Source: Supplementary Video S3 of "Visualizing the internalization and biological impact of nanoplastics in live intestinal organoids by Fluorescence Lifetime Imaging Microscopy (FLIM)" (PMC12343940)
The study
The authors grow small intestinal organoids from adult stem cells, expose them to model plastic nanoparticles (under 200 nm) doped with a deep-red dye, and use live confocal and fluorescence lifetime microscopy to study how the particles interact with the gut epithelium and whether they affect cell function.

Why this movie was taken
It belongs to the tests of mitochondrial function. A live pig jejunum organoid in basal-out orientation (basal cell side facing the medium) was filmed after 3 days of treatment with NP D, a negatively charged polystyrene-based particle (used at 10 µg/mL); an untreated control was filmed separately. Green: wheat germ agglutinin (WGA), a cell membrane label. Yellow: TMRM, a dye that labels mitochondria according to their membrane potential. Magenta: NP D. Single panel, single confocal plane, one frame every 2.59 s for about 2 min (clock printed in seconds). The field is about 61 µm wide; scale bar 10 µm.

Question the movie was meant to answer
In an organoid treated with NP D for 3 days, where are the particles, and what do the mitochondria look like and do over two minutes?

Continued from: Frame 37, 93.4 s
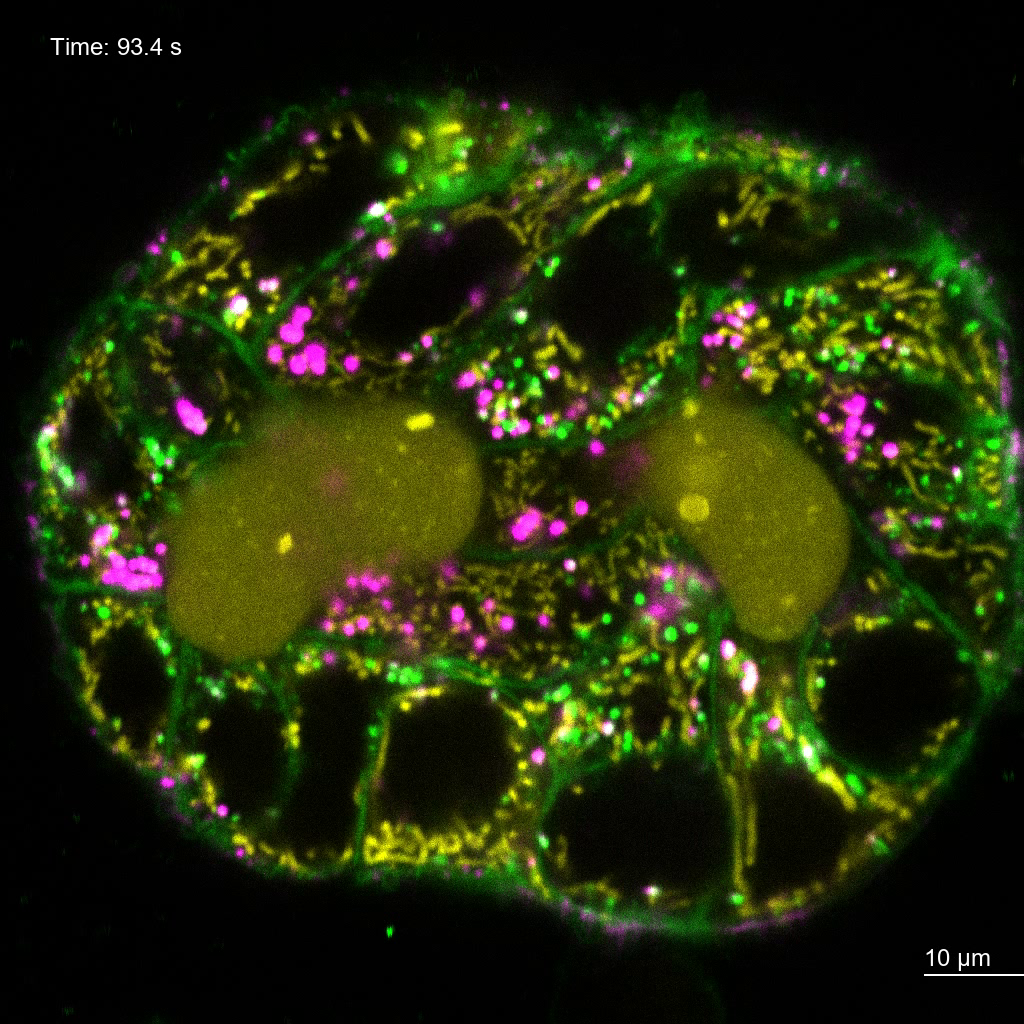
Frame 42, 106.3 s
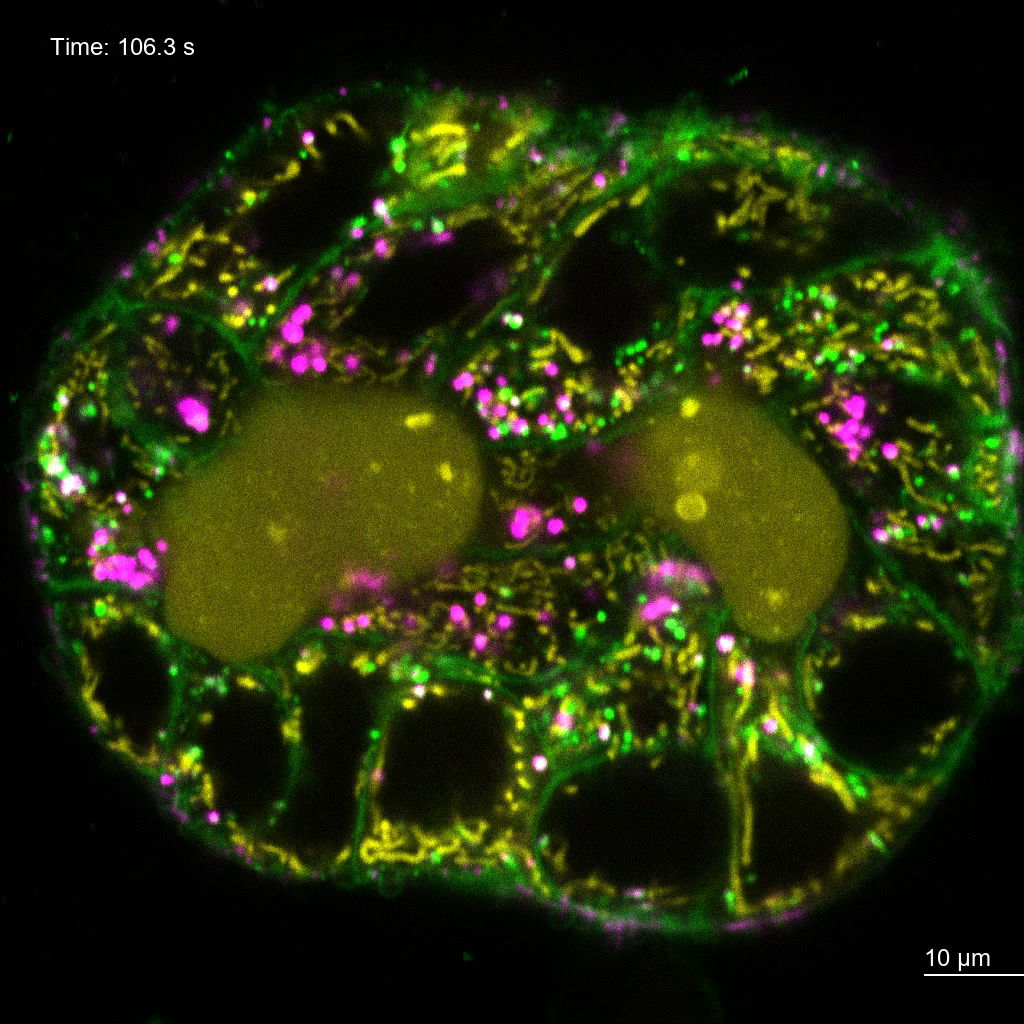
The epithelium keeps its mitochondria energized to 106 s: TMRM still fills the basal network under the lower nucleus, where one tubule now reads as a continuous curve, and the long lateral thread regains brightness. In the upper cell beside the thick border, blurred pieces resolve into parallel rods where long folded tubules lay in the first 10 s, so they are more likely returning to the plane than elongating.

The NP D stores again change in opposite directions. From about 98 s, puncta beneath the larger lumen pocket fade or blur while the cluster beside the smaller one condenses into brighter spots, the reverse of the last interval. That reversal strengthens a drift in depth, now partly undone, over uptake or release. Above the bridge, a second WGA/NP D-positive vesicle appears beside an existing one at 101 s and by 103.8 s is only a dim haze about 1 µm away before it is lost to view. It has probably left the plane; the two do not join.

In the larger pocket, the mid-lumen fragment fades after 96 s and only a dim one returns nearby, while another appears near the bridge-side edge at 106 s, consistent with debris drifting through the plane.

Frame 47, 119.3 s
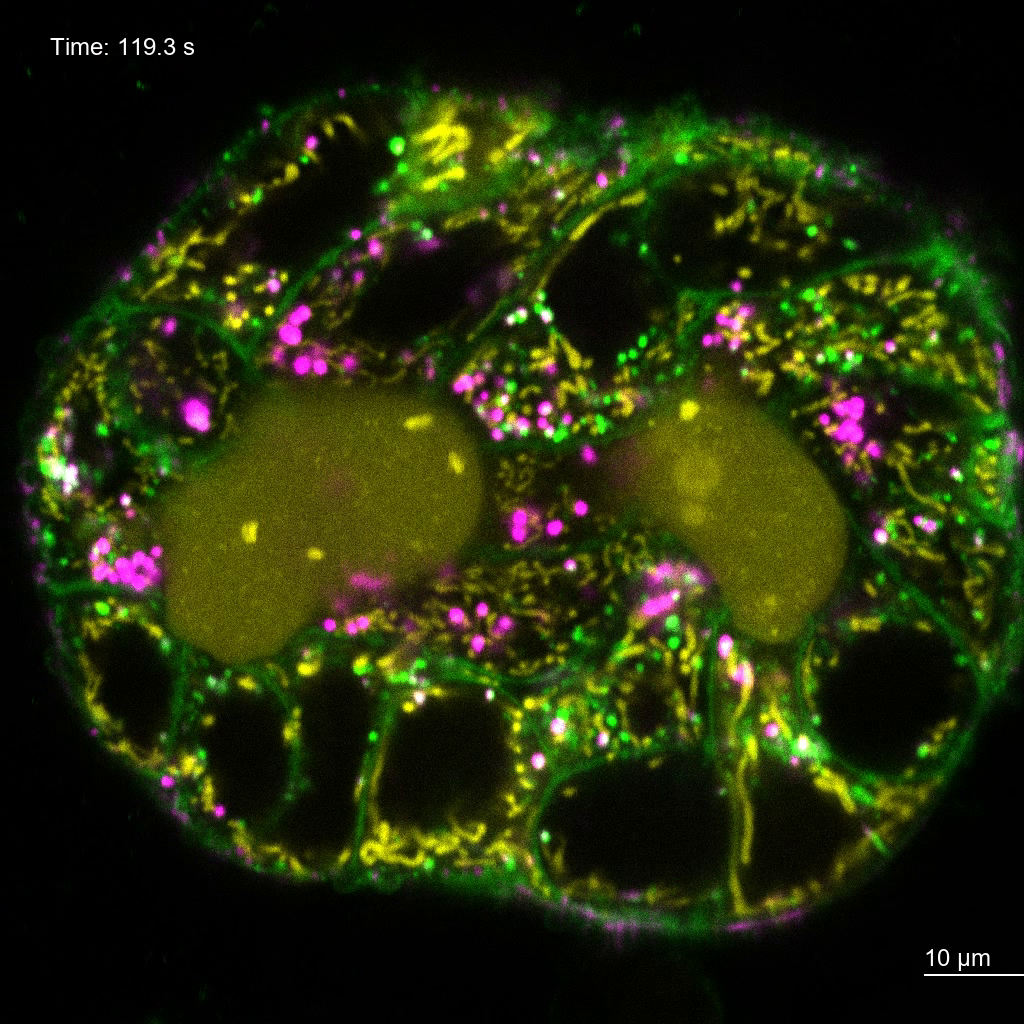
The epithelium keeps its mitochondria energized to 119 s: TMRM retention persists in the basal network and long lateral thread, with no spreading depolarization or fragmentation in these NP D-loaded cells. Beside the thick upper border, parallel rods become a bright zigzag above another rod, much like the folded tubules seen there at the start. The same mitochondria have probably come back into the plane, intact and polarized. Without the control, normal function cannot be claimed.

The NP D-loaded endolysosomal system remains mostly settled but not frozen. In the right-hand cell, the punctum that was carried off comes back about 1 µm toward the tight group, so its transport has reversed. Above the bridge, the second WGA/NP D-positive vesicle is sharp again at 111 s and stays separate from the first, so it returned to the plane.

In the larger lumen pocket, a TMRM-bright fragment brightens and drifts about 1.6 µm, and another appears by 117 s. The smaller pocket's mobile body fades from 114 s as the dim disc of the larger sphere returns and the neighbour near the top stays bright, so the body probably slipped out of plane. Diffuse luminal TMRM has fallen by about 30% in both pockets, while mitochondrial contrast has not fallen.

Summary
The organoid is a closed layer of pig jejunal cells around a lumen. It probably took NP D in from its basal side, and over two minutes it kept its mitochondria polarized. TMRM enters mitochondria according to their membrane potential, and its retention in the basal network and long lateral thread (0–119 s) argues against collapse there. The thread dimmed by about a fifth, to 93 s, and then recovered. Rods, arcs and a transient ring (70–78 s, unrecognizable by 93 s) came and went, but no fission or fusion was established.

NP D stayed in slow stores, probably late endolysosomes near the apical side, while small WGA-positive vesicles reshuffled. One punctum moved 1.5 µm (78–93 s) and partly returned. From 13 s, fine threads showed that the bridge between lumen pockets is at least partly cytoplasm. NP D clusters sharpened and blurred in opposite directions (62 s, reversed after 98 s), and an upper cell's tubules disappeared and returned, so drift in depth explains much of the apparent change. Diffuse luminal TMRM fell by about 30%. The smaller pocket's bright body moved almost 2 µm by 62 s and faded from 114 s.

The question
The movie answers partly. NP D lies along the basal rim, in cytoplasmic puncta and in dense clusters beside the lumen; only some puncta carry WGA (0, 62 and 119 s). Intracellular location is well supported. Endolysosomal identity is inferred here, but in the paper's companion movie (S2) about three quarters of NP D puncta touch LysoSensor-positive structures, against about a third when the two signals are displaced. True luminal particles are uncertain. Mitochondria range from short rods to long tubules, stay TMRM-positive and show no spreading depolarization or fragmentation (compare 0, 62 and 119 s). A single drifting plane cannot separate remodelling from depth change. The separate control (S4) also has mostly short rods with some tubules, similar in apparent length, and similar frame-to-frame change. That gives no sign of a large NP D effect, but one organoid of each, with different sections, cannot exclude a change in potential or shape during the preceding three days. TMRM alone does not measure respiration.

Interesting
The lumen holds strong, diffuse TMRM that declines steadily. The control lumen holds it too, so NP D is not needed for it. Apical efflux or binding to secretions could fill the lumen; bleaching or leakage could drain it. The signal and its fall are certain, the causes are not. Blocking efflux transporters such as P-glycoprotein, varying the light dose and imaging unstained organoids would test this.

In the control, one cell suddenly flooded with TMRM between about 50 and 90 s, perhaps as it was failing. No NP D-loaded cell in view did so. One event cannot show protection, but it shows that such a failure would have been visible. Longer movies of many organoids would give its frequency.

WGA marks a smaller share of large NP D clusters (roughly a quarter to a third) than of small puncta (just under half). WGA may mark recently internalized membrane, and the clusters older, late stores. I am moderately sure of the difference, because bright overlaps saturate the display, and unsure of its meaning. Pulse-chase of WGA and NP D with lysosomal markers would test it.

Neighbouring cells differ in mitochondrial form and NP D load; the right-hand cell's cluster sits in a TMRM-poor patch. This could reflect cell type, organelle crowding, a local particle effect or depth. Three-dimensional imaging with cell-type markers, against untreated controls, would separate these.

